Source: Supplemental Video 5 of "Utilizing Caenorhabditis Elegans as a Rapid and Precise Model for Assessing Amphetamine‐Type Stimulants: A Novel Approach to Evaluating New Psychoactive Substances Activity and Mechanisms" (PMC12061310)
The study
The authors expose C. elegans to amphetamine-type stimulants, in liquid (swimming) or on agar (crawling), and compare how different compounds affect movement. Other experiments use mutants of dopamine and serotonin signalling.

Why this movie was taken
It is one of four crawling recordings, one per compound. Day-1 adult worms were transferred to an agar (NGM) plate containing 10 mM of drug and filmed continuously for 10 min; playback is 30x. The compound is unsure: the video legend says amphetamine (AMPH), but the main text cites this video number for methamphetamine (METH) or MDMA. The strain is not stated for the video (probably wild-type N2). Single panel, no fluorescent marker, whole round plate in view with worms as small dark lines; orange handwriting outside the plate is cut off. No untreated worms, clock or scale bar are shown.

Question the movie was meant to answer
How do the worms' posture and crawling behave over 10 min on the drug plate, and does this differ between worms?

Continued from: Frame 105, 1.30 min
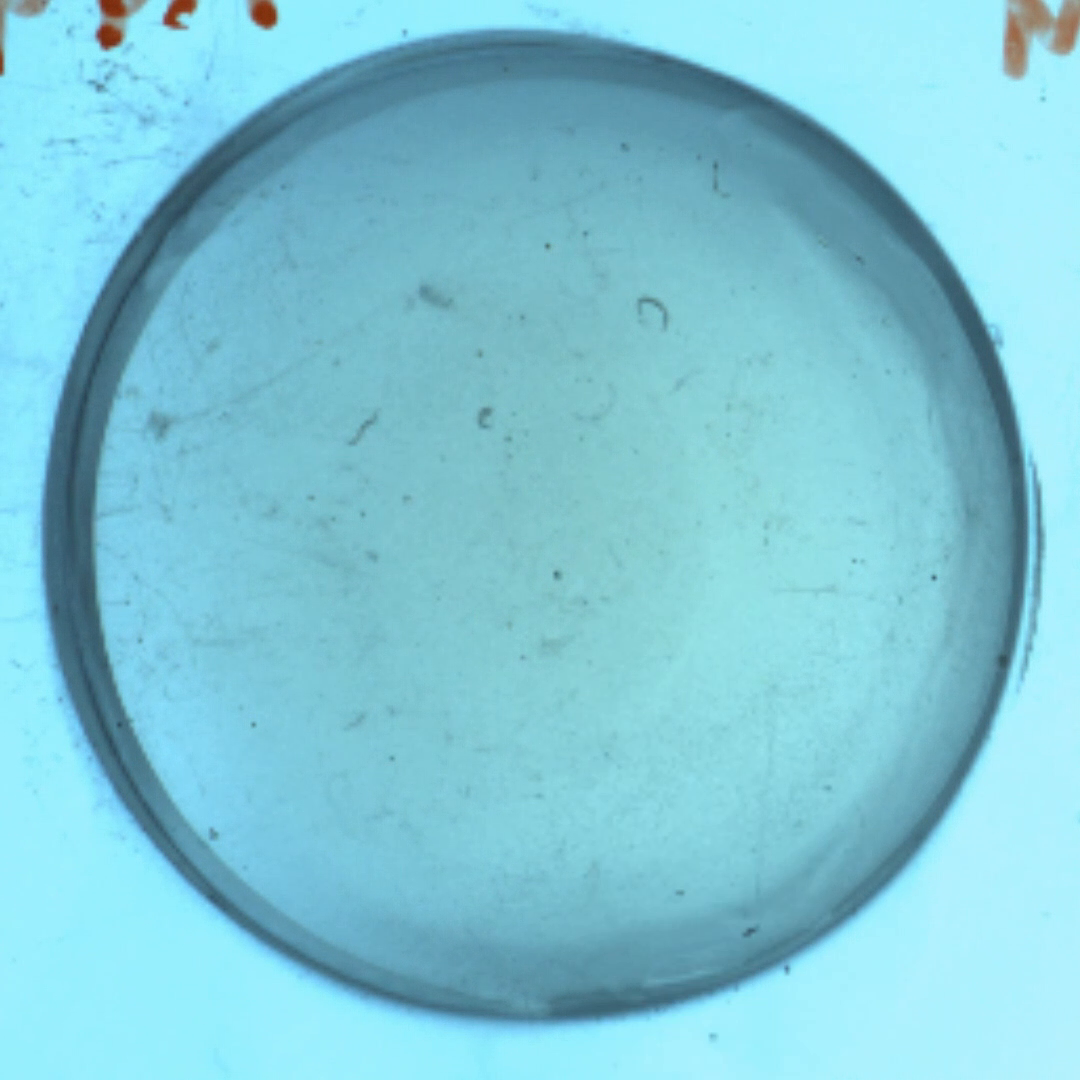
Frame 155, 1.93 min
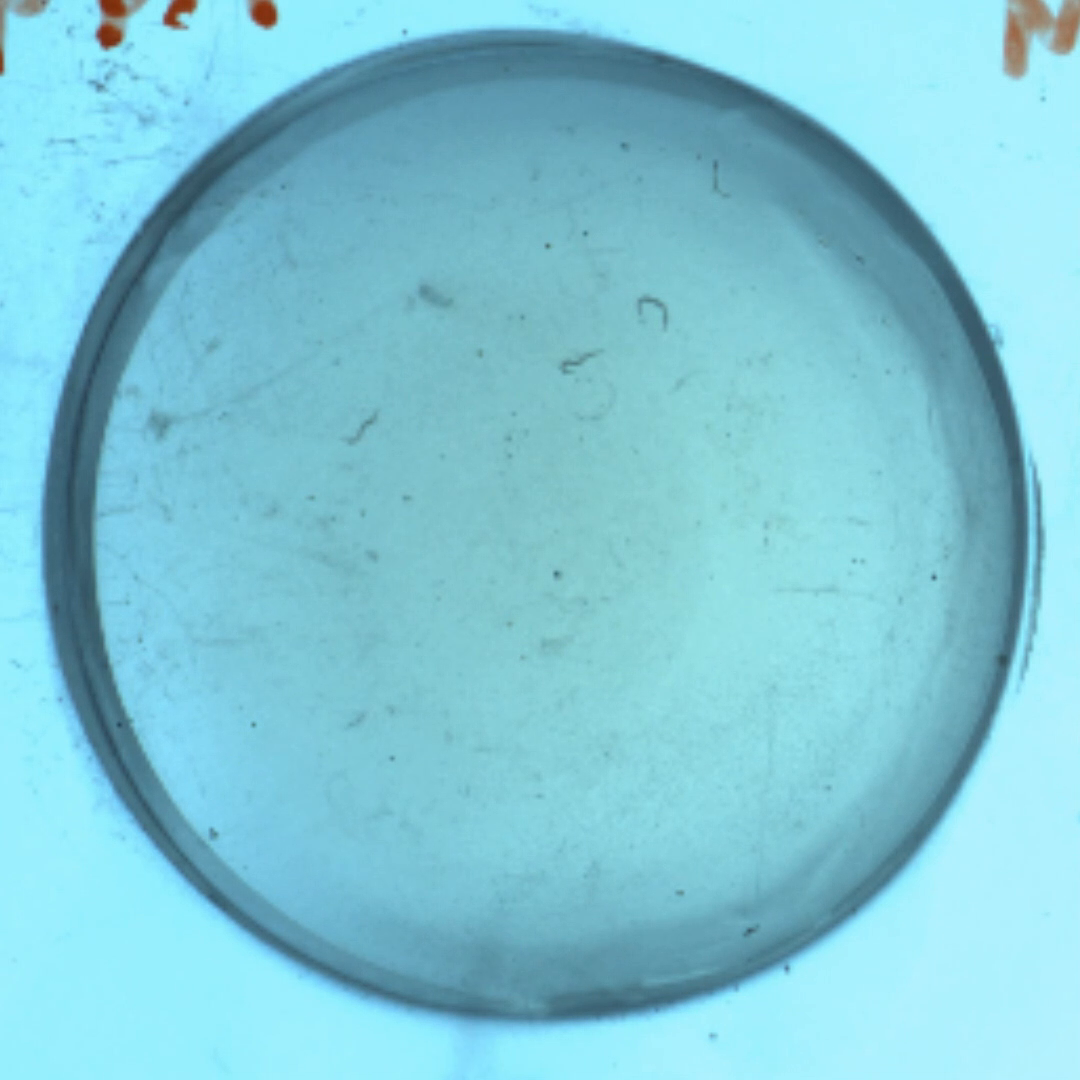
The third worm is the first to crawl, then it stops. It unfolds from its hook and moves about one body length in roughly 6 s, reaches about 1.7 body lengths by 1.50 min, and then stays in one place. Its motor circuit could therefore pass alternating bends along the body and push against this agar, so the surface itself does not prevent crawling. The early run fits an escape from handling, which would fade by itself. Amphetamine-raised dopamine slowing the motor neurons could also contribute, but 15 to 20 s is early for drug entry. It stops as a shallow zigzag with a kinked rear end, not a C.

The second worm keeps its S in place. The first remains a C after nearly 90 s, with one end slightly less curled, so a little muscle adjustment probably persists. All three now hold different shapes without travelling, which points to loss of propulsion without a shared posture. The hook after placement did not predict a lasting fold.

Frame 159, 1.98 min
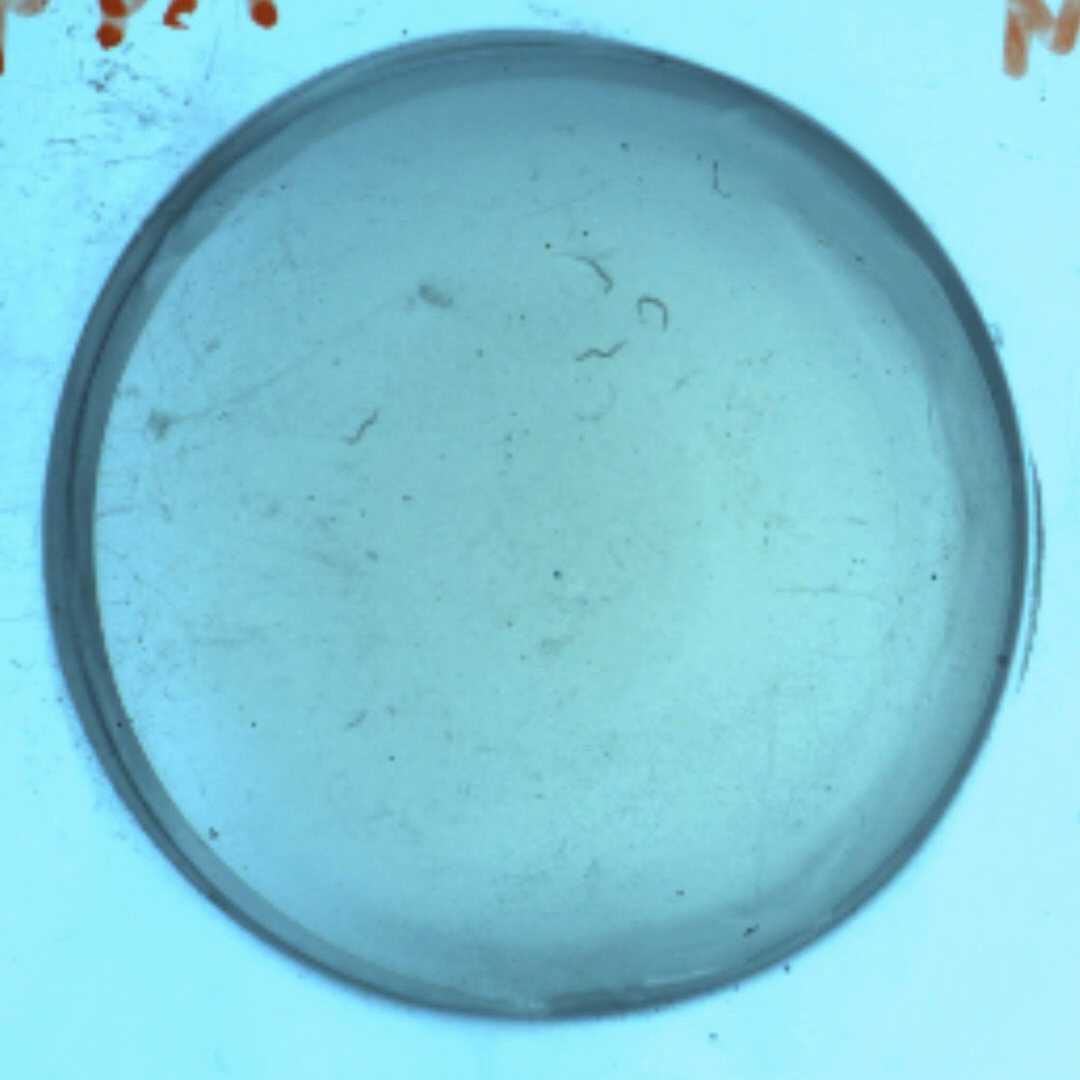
The third worm is propelling itself again: after about 20 s in one place, it moves roughly half a body length within about 3 s, in the direction away from its kinked rear end. Its sharp zigzag relaxes into shallower alternating bends, so its motor circuit can still pass bends along the body, and its earlier stop was a pause, not a lasting loss of propulsion. The pick touched the agar about two body lengths away at 1.94 min. In other work vibration excites touch receptor neurons and can restart movement, so the transfer may have prompted the crawl, but a spontaneous restart fits as well.

The fourth worm, left by that touch, lies in a shallow arc with one bent end, so a deep hook does not follow every placement. The first keeps its C and the second its S, neither shifting in response. If the touch did trigger the crawl, responsiveness differs between worms; the two still ones are also those longest on the drug, though the third is nearer the pick than the second.

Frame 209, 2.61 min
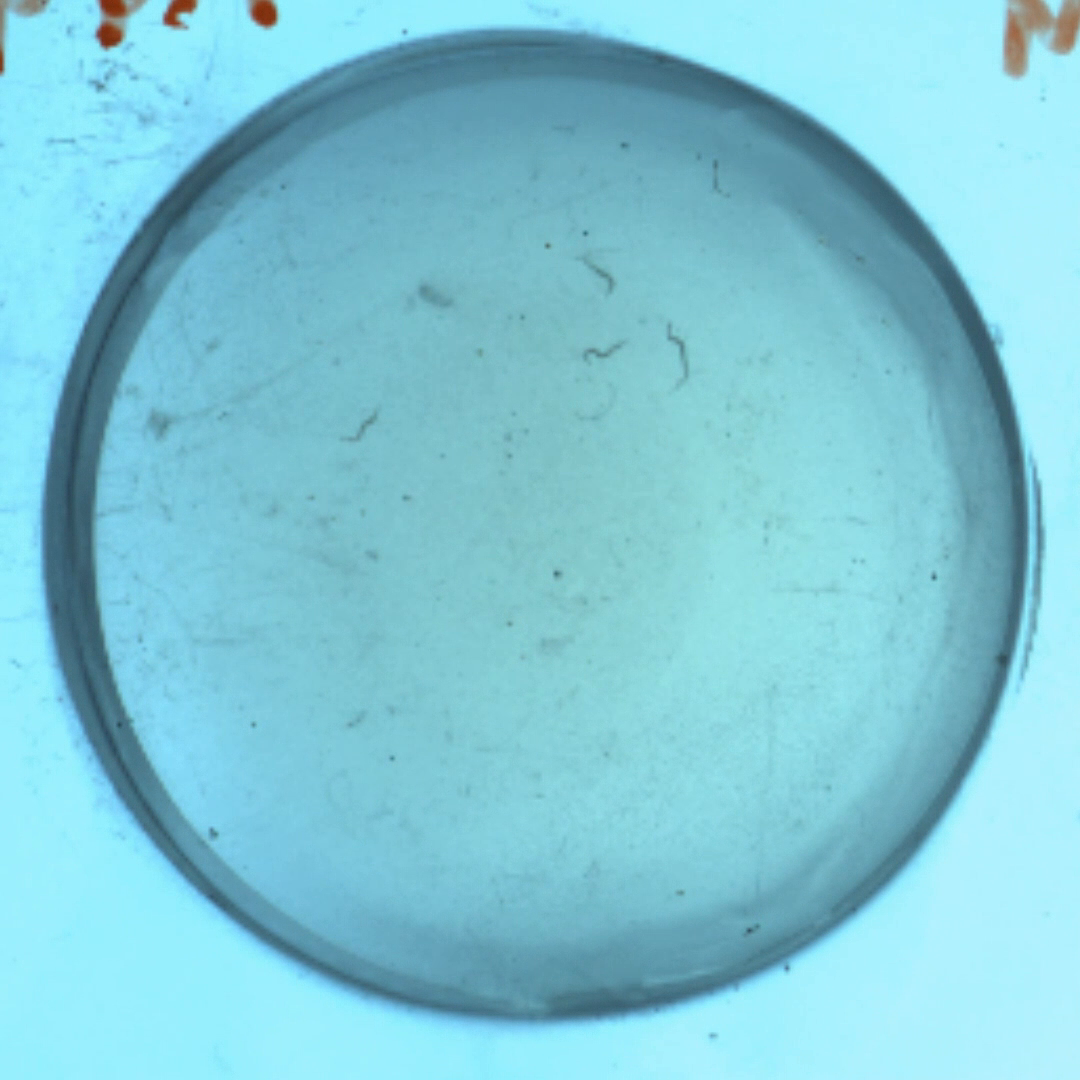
The first worm leaves its long-held C and begins crawling, so nearly two minutes on the drug has not locked its muscles. Between 2.29 and 2.39 min it opens into an extended body with several alternating bends, then edges onward, ending about three quarters of a body length away by 2.61 min. Its motor circuit can still recruit both sides in opposition, but propulsion is slow. This weakens my link between longer exposure and unresponsiveness. No pick is visible near the restart, so it may be spontaneous.

The third worm's crawl soon fades: after a small advance it lies nearly straight by 2.08 min, then curls one end progressively into a hook while staying in place. Its muscles are active, but bending is probably confined to that end rather than travelling along the body. The second keeps a slightly more angular S, and the fourth bends more sharply with little displacement. Intermittent failure to sustain bend propagation fits all four better than paralysis, although drug and handling remain inseparable.

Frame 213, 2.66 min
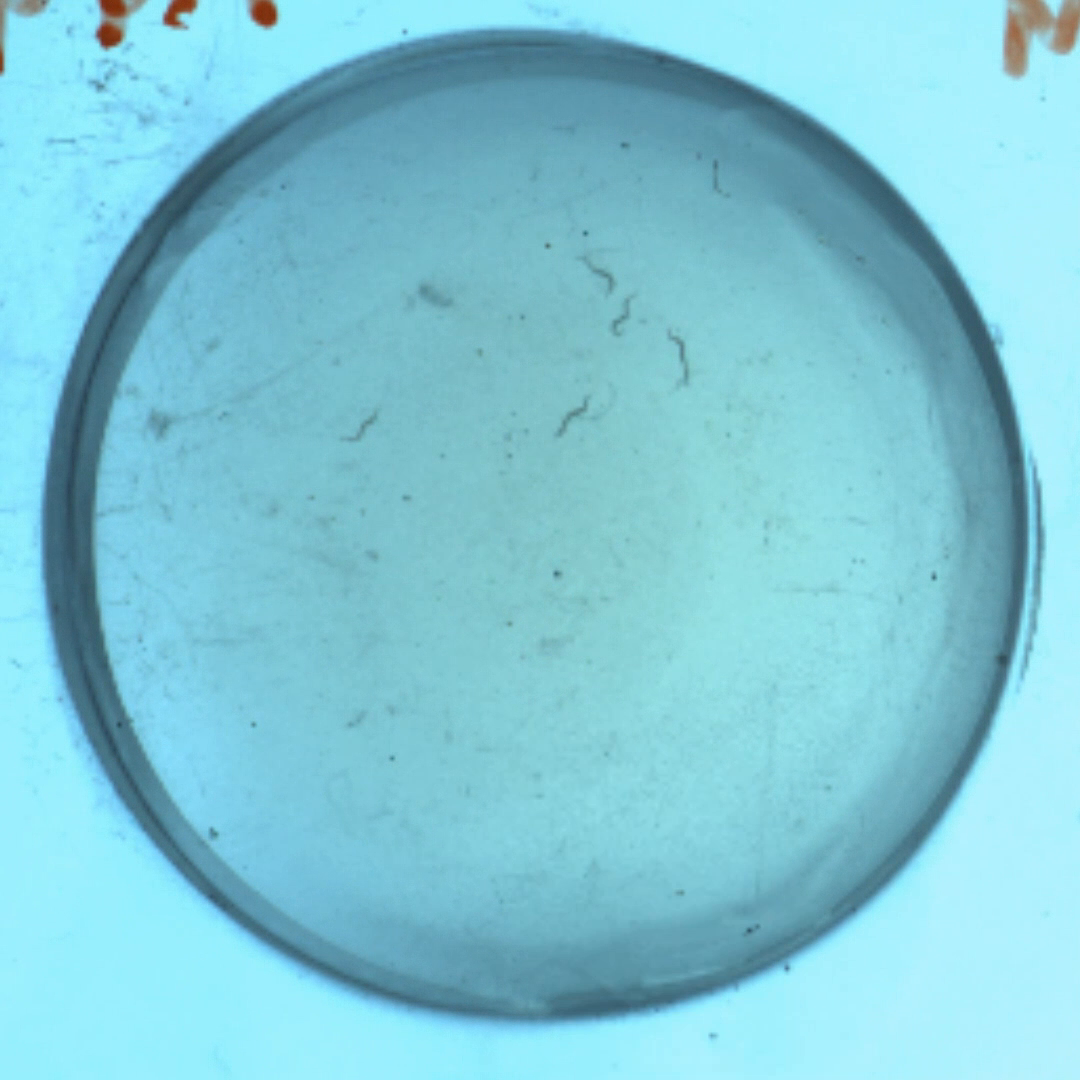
A fifth worm joins the plate, and a neighbour changes place too fast to have crawled there. The pick returns at 2.63 min, still blurred above the agar; by 2.64 min the hook-ended worm is gone from its spot and two worms lie nearby, one in a compact S with a hooked end, the other extended with alternating bends. The compact S probably is the displaced worm, keeping its hook, and the extended one the newcomer, but identities are uncertain. About a body length in roughly a second exceeds usual adult crawling in other work, so the pick probably dragged or lifted it, or footage was cut. I would not count this as propulsion or a touch response.

Of the other three, two hold their posture. The long, extended worm draws one end in slightly without travelling, so its muscles remain active. Nothing visibly moves between 2.64 and 2.66 min, which may be a repeated frame, so the newcomer's crawling cannot be judged yet.

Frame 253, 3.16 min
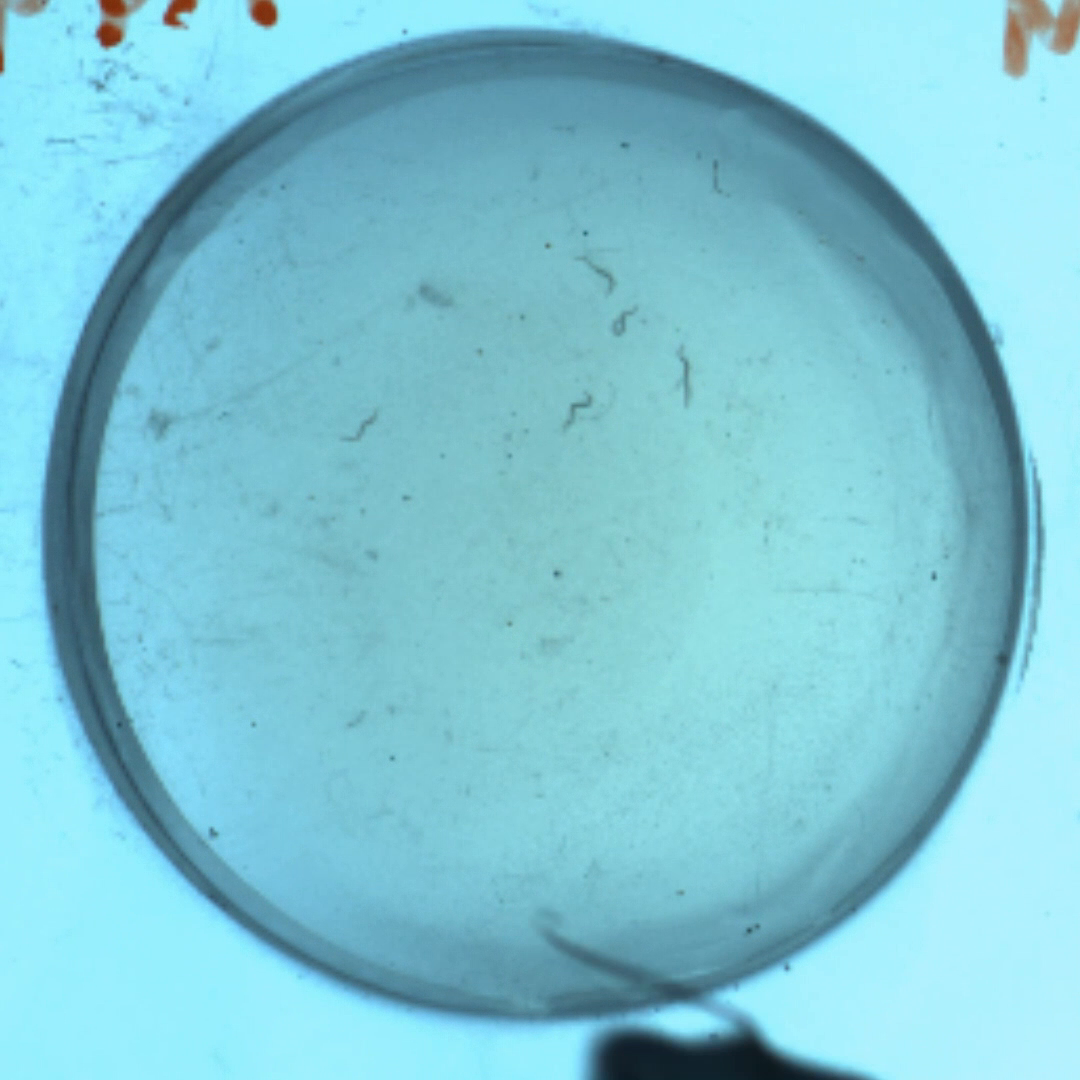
The worms keep bending without sustaining a crawl, and for about 25 s no pick is in view, so these movements are unlikely to be immediate touch responses. The compact-S worm curls its hooked end into a small loop by about 2.75 min and holds it to the end of this interval without travelling. Muscles on one side of that end are probably activated strongly while the bend fails to pass down the body. The central worm first straightens almost completely at 2.71 to 2.73 min, then within a few seconds throws itself into a sharp zigzag with its ends drawn together, and keeps that shape. Both sides still contract, yet with almost no net displacement.

The extended worm on the other side of the compact S kinks sharply near 2.85 min, then creeps lengthwise as its bends flatten, by only about a quarter of a body length in half a minute. That is propulsion, but very slow. The remaining two worms stay in place: one straightens slightly at one end, and the isolated shallow-S worm does not visibly change.

Weak or poorly coordinated bend propagation fits better than paralysis in at least the three most active worms. Slowing by raised dopamine is possible, but recovery from handling remains an alternative. The pick reappears only at the end, with no sixth worm yet.

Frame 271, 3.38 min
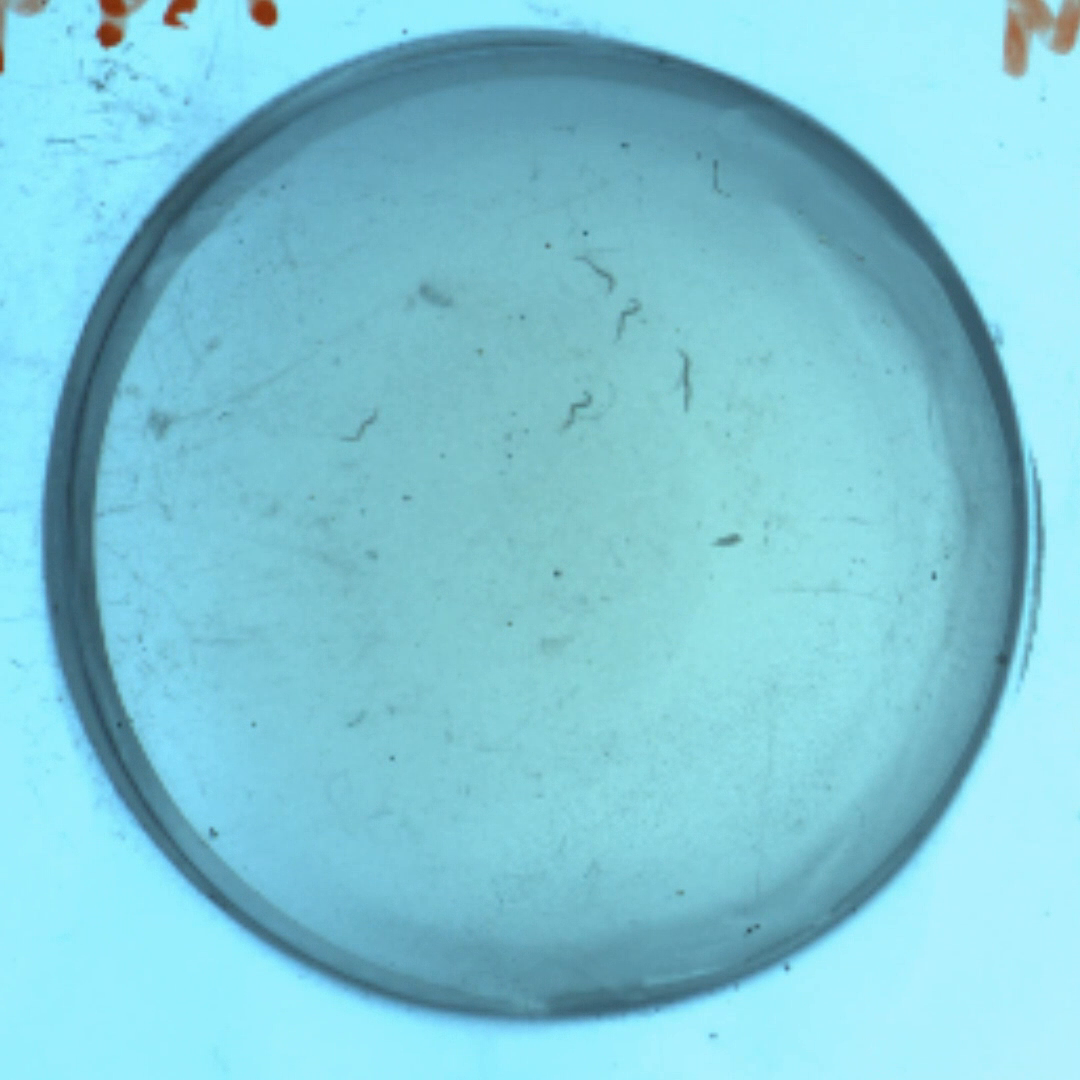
The compact-S worm moves its deep bend from one end of the body to the other. Its loop opens between about 3.23 and 3.28 min and that end straightens, while the opposite end bends into a hook by 3.33 min, with almost no displacement. The strong one-sided contraction at the first end was therefore reversible, which argues against a drug-locked muscle spasm. The motor circuit can release a deep bend at one end and build one at the other, but this does not become a travelling wave that pushes the body along.

The extended worm creeps on lengthwise by only about a tenth of its body, while the central worm and the other two essentially hold their shapes.

The pick touches down near 3.3 min and leaves a short, thick spindle, not a recognisable worm. It could be a sixth worm tightly folded, or a clump of bacteria carried on the wire, perhaps with a worm inside; it does not change by 3.38 min. A similar spindle lay in the opening view, which now looks more like a still taken from later in this recording. None of the five worms clearly flees this more distant touch.

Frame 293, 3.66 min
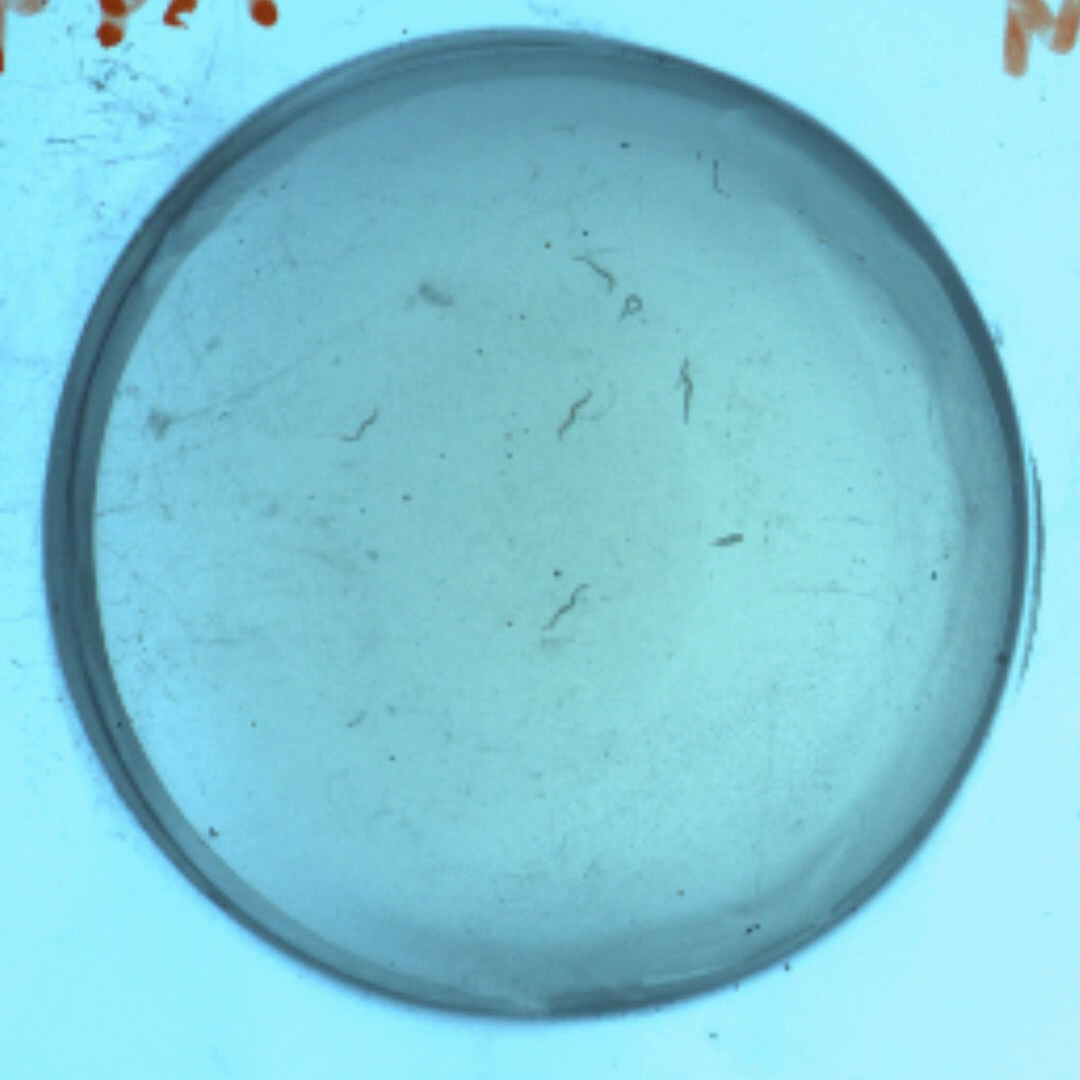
The compact-S worm curls into a loop again, but at the end opposite its previous loop. The new hook closes by about 3.5 min and draws the rest of the body in, without carrying the worm anywhere. Deep bending is therefore not confined to one end, so it cannot be explained by a lasting contraction of one local group of muscles or by head bending alone. Either end's motor neurons can probably drive one side strongly for several seconds. We cannot tell head from tail, so which end bends first is unknown.

The central worm does the opposite: its tight zigzag opens into shallower alternating bends between about 3.47 and 3.57 min, then holds. Both ends move outward, so it lengthens by unbending rather than crawling. The worm nearest the spindle kinks slightly more, while the other two barely change.

The pick touches down away from the group at 3.63 min, and by 3.66 min another worm lies there with alternating bends. All five others remain, so it is a sixth worm, just placed. The spindle still does not move, which increasingly favours debris or a clump.

